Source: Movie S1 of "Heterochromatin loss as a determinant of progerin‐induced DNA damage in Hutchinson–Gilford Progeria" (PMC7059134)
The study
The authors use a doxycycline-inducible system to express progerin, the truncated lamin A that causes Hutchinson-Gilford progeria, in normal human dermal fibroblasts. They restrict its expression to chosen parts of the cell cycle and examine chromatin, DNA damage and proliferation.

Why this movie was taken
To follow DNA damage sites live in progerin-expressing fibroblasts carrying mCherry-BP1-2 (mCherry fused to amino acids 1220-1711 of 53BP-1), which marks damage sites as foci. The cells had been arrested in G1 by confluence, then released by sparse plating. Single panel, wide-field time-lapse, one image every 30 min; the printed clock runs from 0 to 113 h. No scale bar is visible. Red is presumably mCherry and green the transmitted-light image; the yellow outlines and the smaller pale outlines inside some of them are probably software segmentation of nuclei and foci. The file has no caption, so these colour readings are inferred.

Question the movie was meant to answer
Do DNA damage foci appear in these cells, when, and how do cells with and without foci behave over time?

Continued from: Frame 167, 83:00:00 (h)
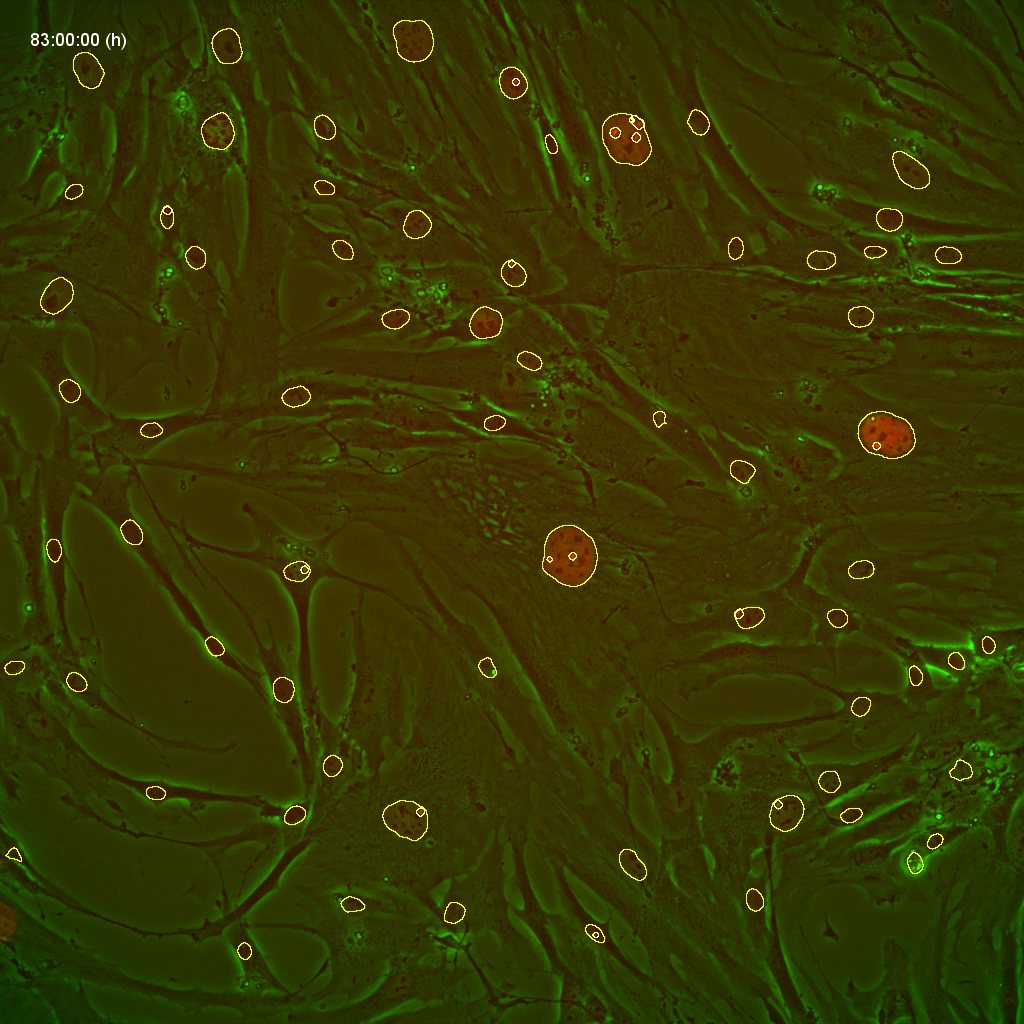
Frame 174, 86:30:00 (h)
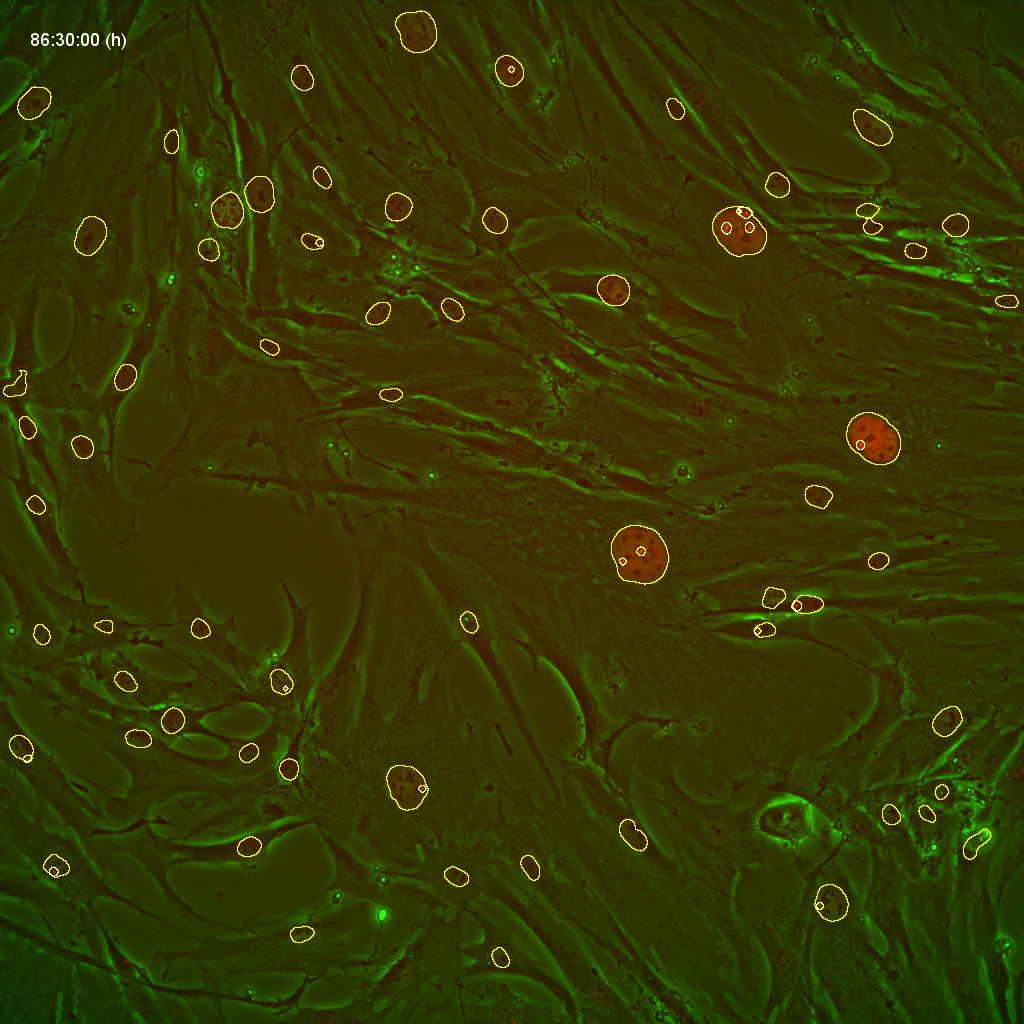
The damaged fibroblasts are carrying the same lesions along rather than continually making new ones. One strong mCherry-BP1-2 expresser crawls steadily past its neighbours, yet its three or four foci keep nearly the same arrangement in the nucleus. The broad, striated cell also keeps two foci in place, with a brief third mark at 85 h, and another strong expresser holds one. This stability argues against detection noise and fits long-lived 53BP1 bodies on unrepaired breaks. Damage here coexists with active migration but not with division.

Weak expressers still cycle. One without a marked focus is flat at 84 h, round at 85 h, and has paired nuclei at 85.5 h that move apart by 86.5 h. A second rounded cell at 85 h gives way to small neighbouring nuclei, probably daughters, and another unmarked cell rounds up at 86.5 h, probably entering mitosis. Outlined nuclei stay in the mid-60s, so departures or missed detections probably mask births. Two weaker, fairly large nuclei keep single marks without dividing.

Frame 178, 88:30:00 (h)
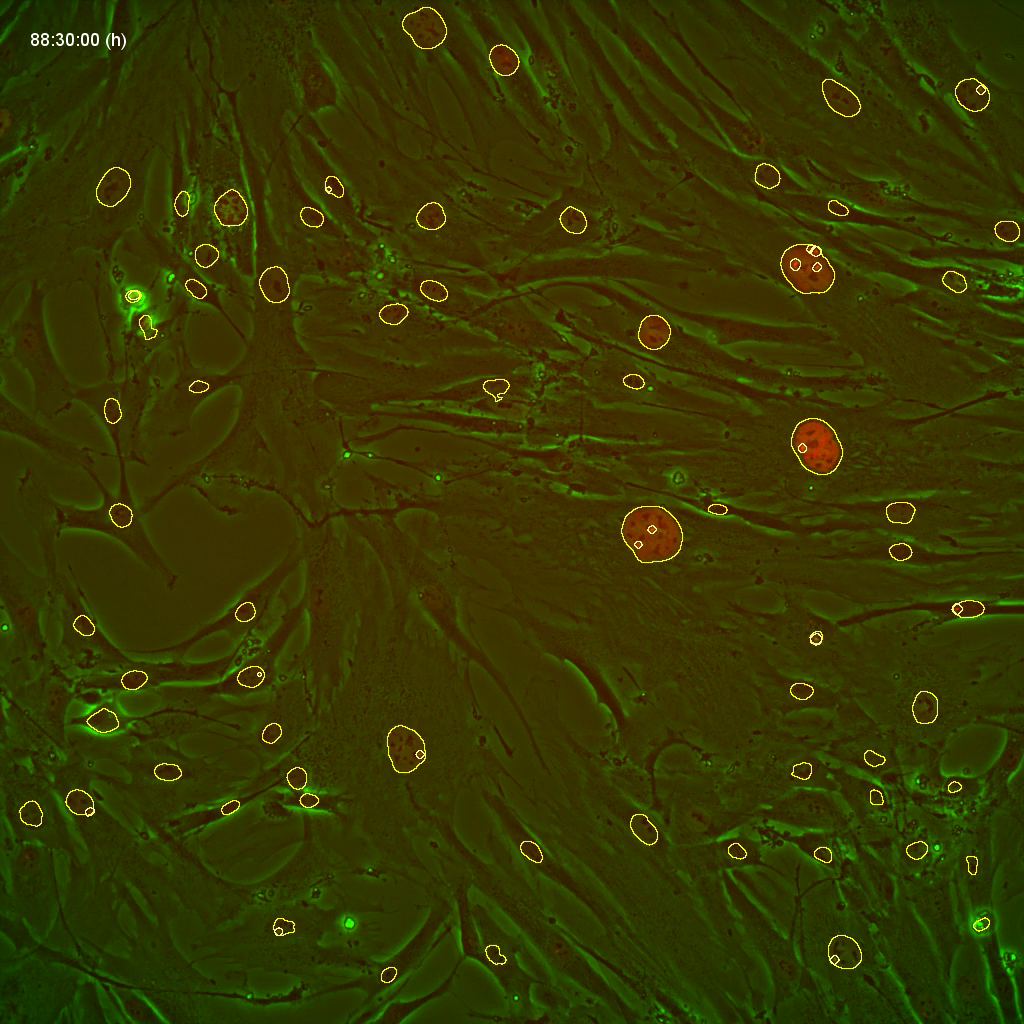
Division and damage stay separate: weak expressers complete two more mitoses, while the strong mCherry-BP1-2 expressers hold their lesions. The cell that rounded at 86.5 h was indeed in mitosis, with two small nuclei at 87 h that lie well apart by 88.5 h. Another unmarked cell is flat at 87 h, brightly rounded at 87.5 h, paired at 88 h and separating at 88.5 h, and none of these daughters carries a mark. Two further cells brighten and round up at 88.5 h, probably in or entering mitosis.

The migrating strong expresser keeps four marks in the same arrangement, and another keeps one. The broad, striated fibroblast keeps two; its third mark, present at 87.5 and 88 h, is probably a weak focus near the detection limit. Both weaker, fairly large nuclei keep single marks.

A fast-crawling spindle cell carries a lasting mark at its nucleus's trailing pole. This could be damage, or a nuclear bleb or micronucleus.

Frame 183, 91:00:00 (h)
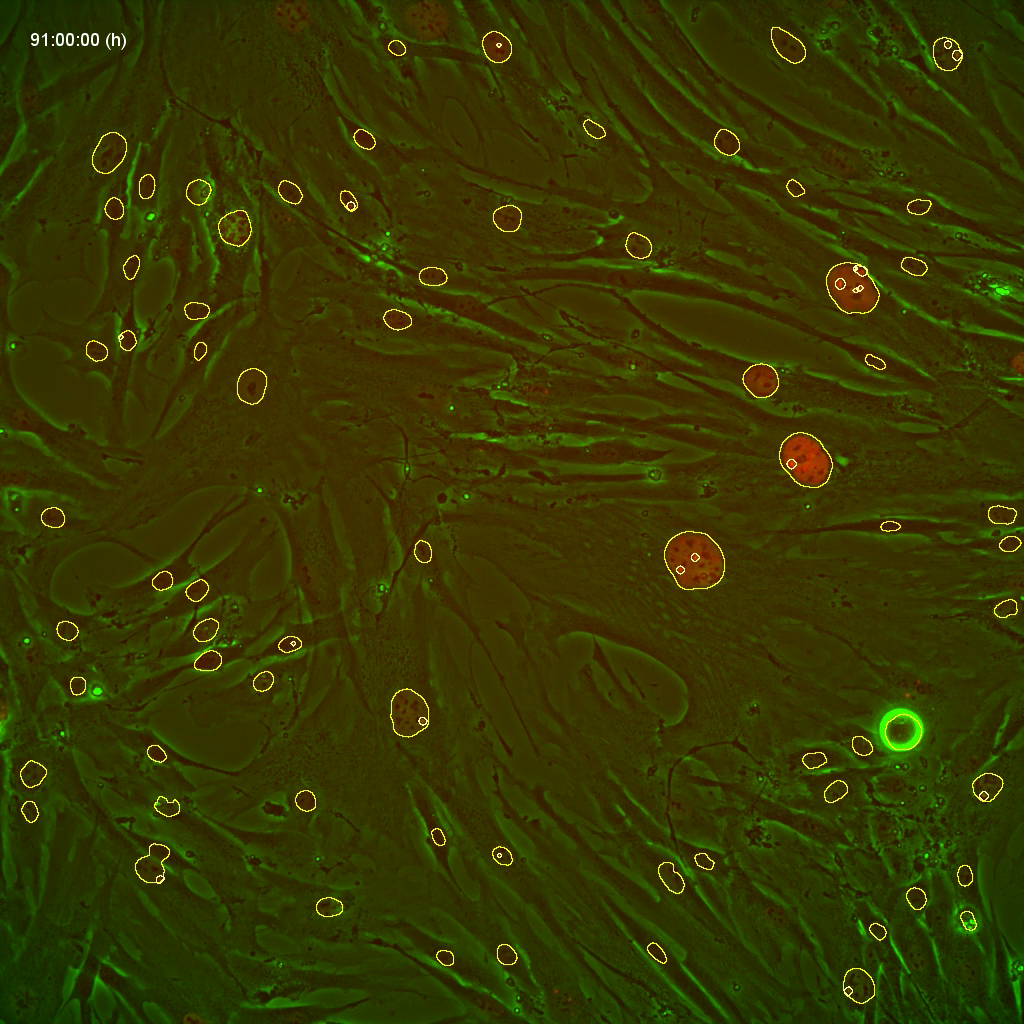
Division continues among weak expressers. The two cells that rounded at 88.5 h give way to small paired nuclei by 89 h, confirming mitosis, and another weak expresser appears as a bright doublet at 89 h whose nuclei then move apart. A larger cell behaves differently: its fairly large nucleus, with no marked focus, is last outlined at 89 h, and by 90 h a bright cell is retracting there, becoming a smooth sphere by 90.5 h. This is probably mitotic rounding after nuclear envelope breakdown. At 91 h it remains undivided, whereas smaller cells separated within about half an hour, so mitotic delay or detachment remains possible.

The strong mCherry-BP1-2 expressers keep their lesions: about four foci in the migrating cell, one in its neighbour and two in the broad, striated fibroblast. One weaker, fairly large nucleus goes from one mark to two from 89 h onward, suggesting that damage can still accumulate. The spindle cell leaves the field, its polar mark unresolved.

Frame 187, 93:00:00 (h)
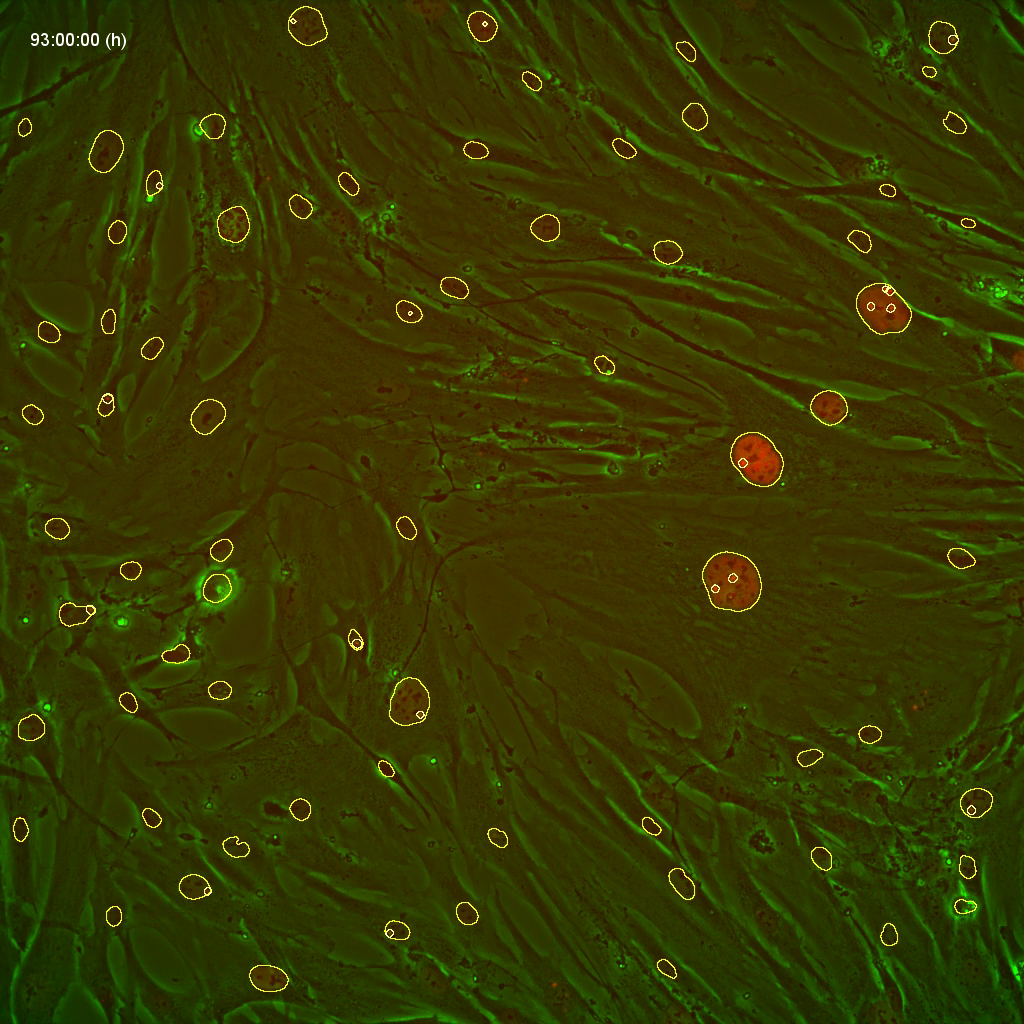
Weak expressers still complete mitosis quickly, while the large sphere now looks like a cell that has lost its grip. It shifts more than a cell width between 91 and 91.5 h, reaches the field's edge by 92 h and is gone at 93 h, never visibly dividing. That drift favours weak attachment, although a delayed mitotic cell could also be dislodged, so mitotic rounding is less secure than I suggested. Its small neighbour gives the contrast: flat and unmarked at 91 h, rounded at 91.5 h, with two small nuclei at 92 h. Another weak expresser in the crowded cluster rounds up at 93 h, probably entering mitosis.

The strong mCherry-BP1-2 expressers keep three or four, one, and two foci in stable arrangements as their nuclei move, supporting persistent lesions. A fourth, moderately strong expresser also migrates without a marked focus. The weaker nucleus that had gained a second mark shows one again, so my suggestion of accumulating damage weakens; repair or detection flicker could explain the loss.

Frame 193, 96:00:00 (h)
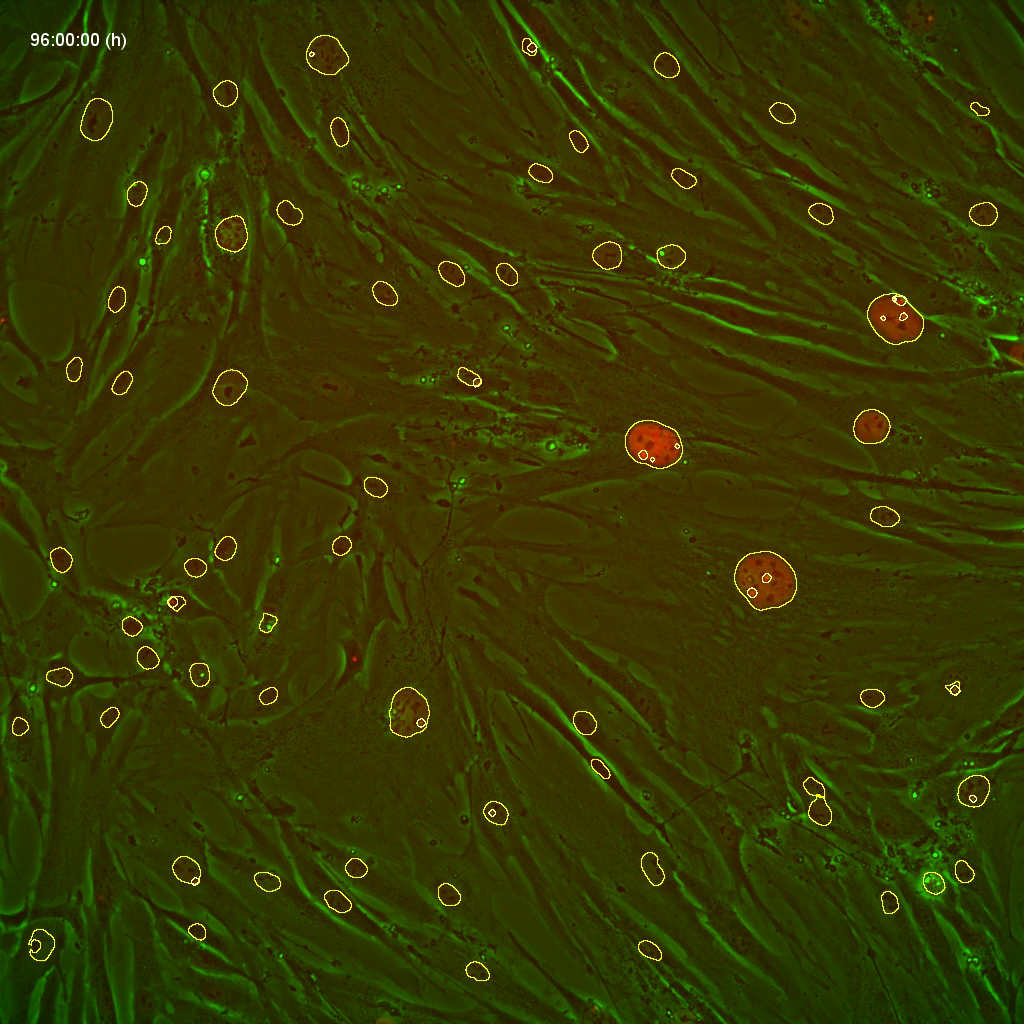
The strongest mCherry-BP1-2 expresser, which had held a single focus, is probably gaining damage sites. A second mark appears beside the first at 94 h and persists to 96 h, while a third, at the opposite end of the nucleus, is marked only at 96 h and needs to last. The second could be a fresh break recruiting 53BP1 or a weak focus growing past the detection limit. This qualifies my view that such cells only carry old lesions. The cell still crawls several tens of hours into the experiment, undivided while in view, so motility is not blocked.

The other strong expressers are unchanged: one keeps three or four foci in place, and the broad, striated fibroblast keeps two, with a third only at 95 h. The moderately strong expresser migrates away without a marked focus, so bright reporter alone does not create marks.

The weak expresser that rounded at 93 h gives way to small neighbouring nuclei by 93.5 h, probably daughters. A bright rounded body amid debris at 96 h could be dividing or dying.

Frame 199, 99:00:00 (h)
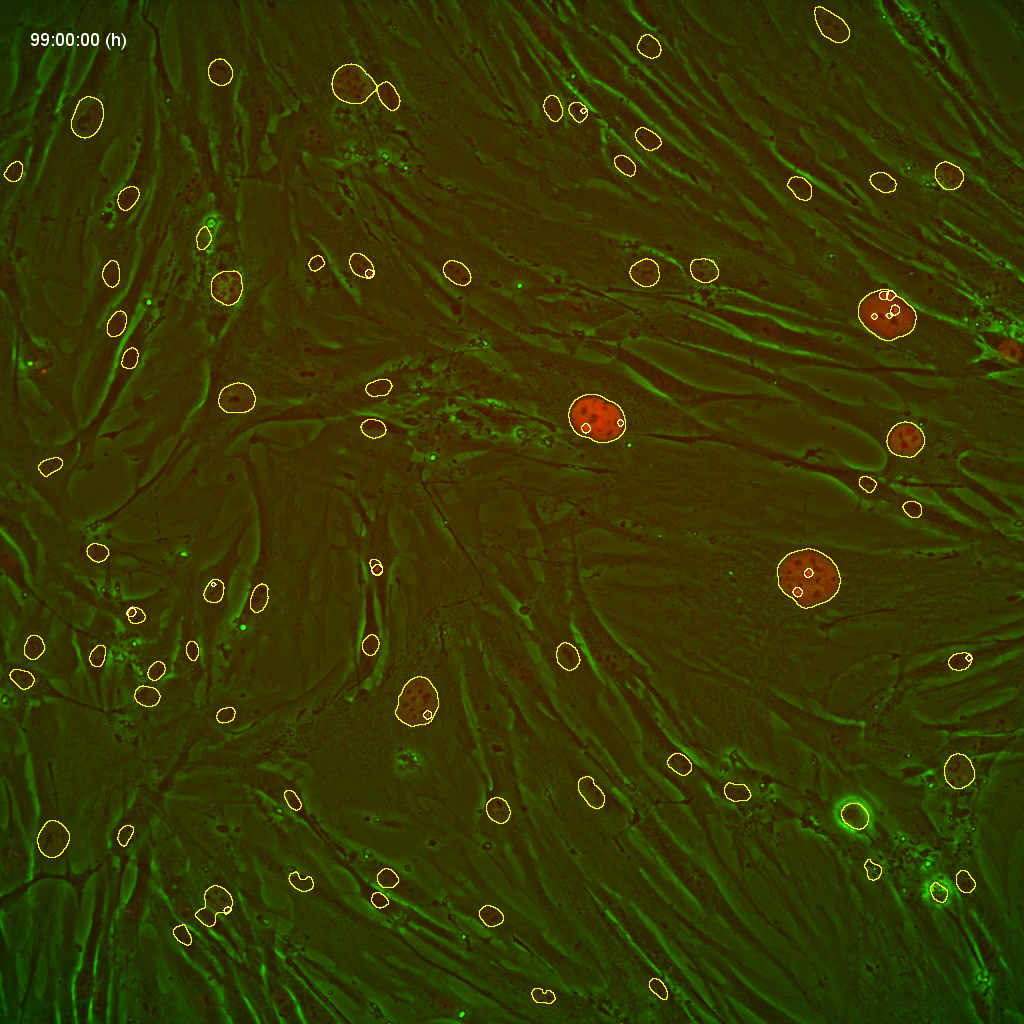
The extra marks in the strongest mCherry-BP1-2 expresser look less like steady new damage than I suggested. The opposite-end mark lasts from 96 to 98 h and is present at 99 h, so it may be a real weak focus. The second mark disappears after 98 h, leaving one marked focus at 98.5 h and two at 99 h; repair or a signal near the detection limit could explain this. The broad, striated fibroblast keeps its two foci, and the migrating multi-focus cell goes from about four marks to five only at 99 h. None divides.

Weak expressers still complete mitosis quickly. One unmarked cell is flat at 97.5 h, round at 98 h, paired at 98.5 h and separating at 99 h; another rounds at 96.5 h and gives way to small paired nuclei by 97 h. A third, flat at 98.5 h, rounds up at 99 h, probably entering mitosis. The refractile body amid debris stays undivided for 3 h, favouring death or poor attachment. One weaker, fairly large nucleus keeps its mark; another loses its at 99 h.

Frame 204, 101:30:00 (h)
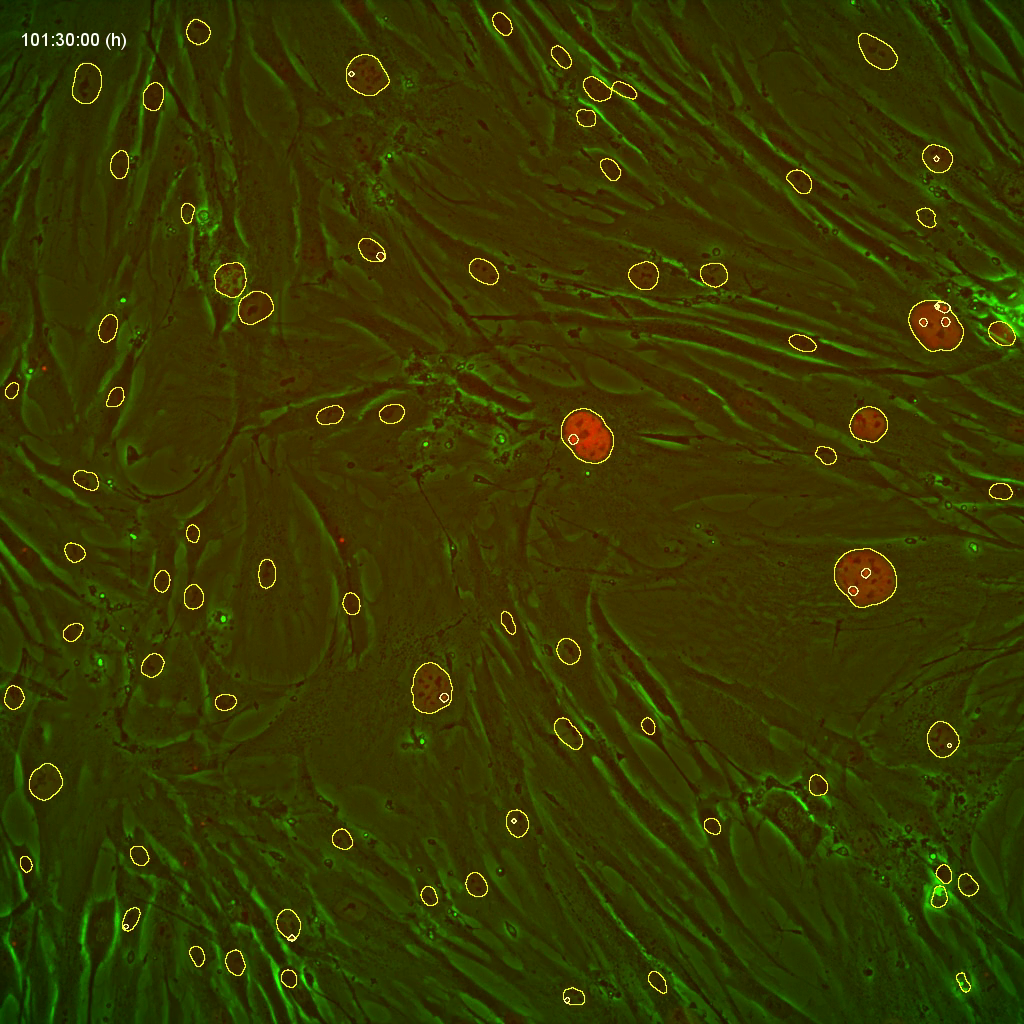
Weak expressers keep dividing, while strong mCherry-BP1-2 expressers with foci still do not. The cell that rounded at 99 h was in mitosis: two small nuclei flank its position at 99.5 h and move apart by 100 h. A neighbouring unmarked cell is flat at 100 h, brightly rounded at 100.5 h, paired at 101 h, and has well-separated daughters without marks at 101.5 h.

The strongest expresser retains only its original focus. Its opposite-end mark is gone by 100 h, and a mark beside the original appears only at 100 and 100.5 h. My earlier suggestion that this cell was gaining lasting damage therefore weakens; short-lived 53BP1 recruitment or signal near the detection limit fits better. By contrast, the broad, striated fibroblast holds two foci in place, probably persistent lesions. The migrating multi-focus cell keeps about five marks until 101 h and then four.

Another moderately strong expresser crawls on without a marked focus. Marks appearing in a few weaker nuclei at the end need to persist.

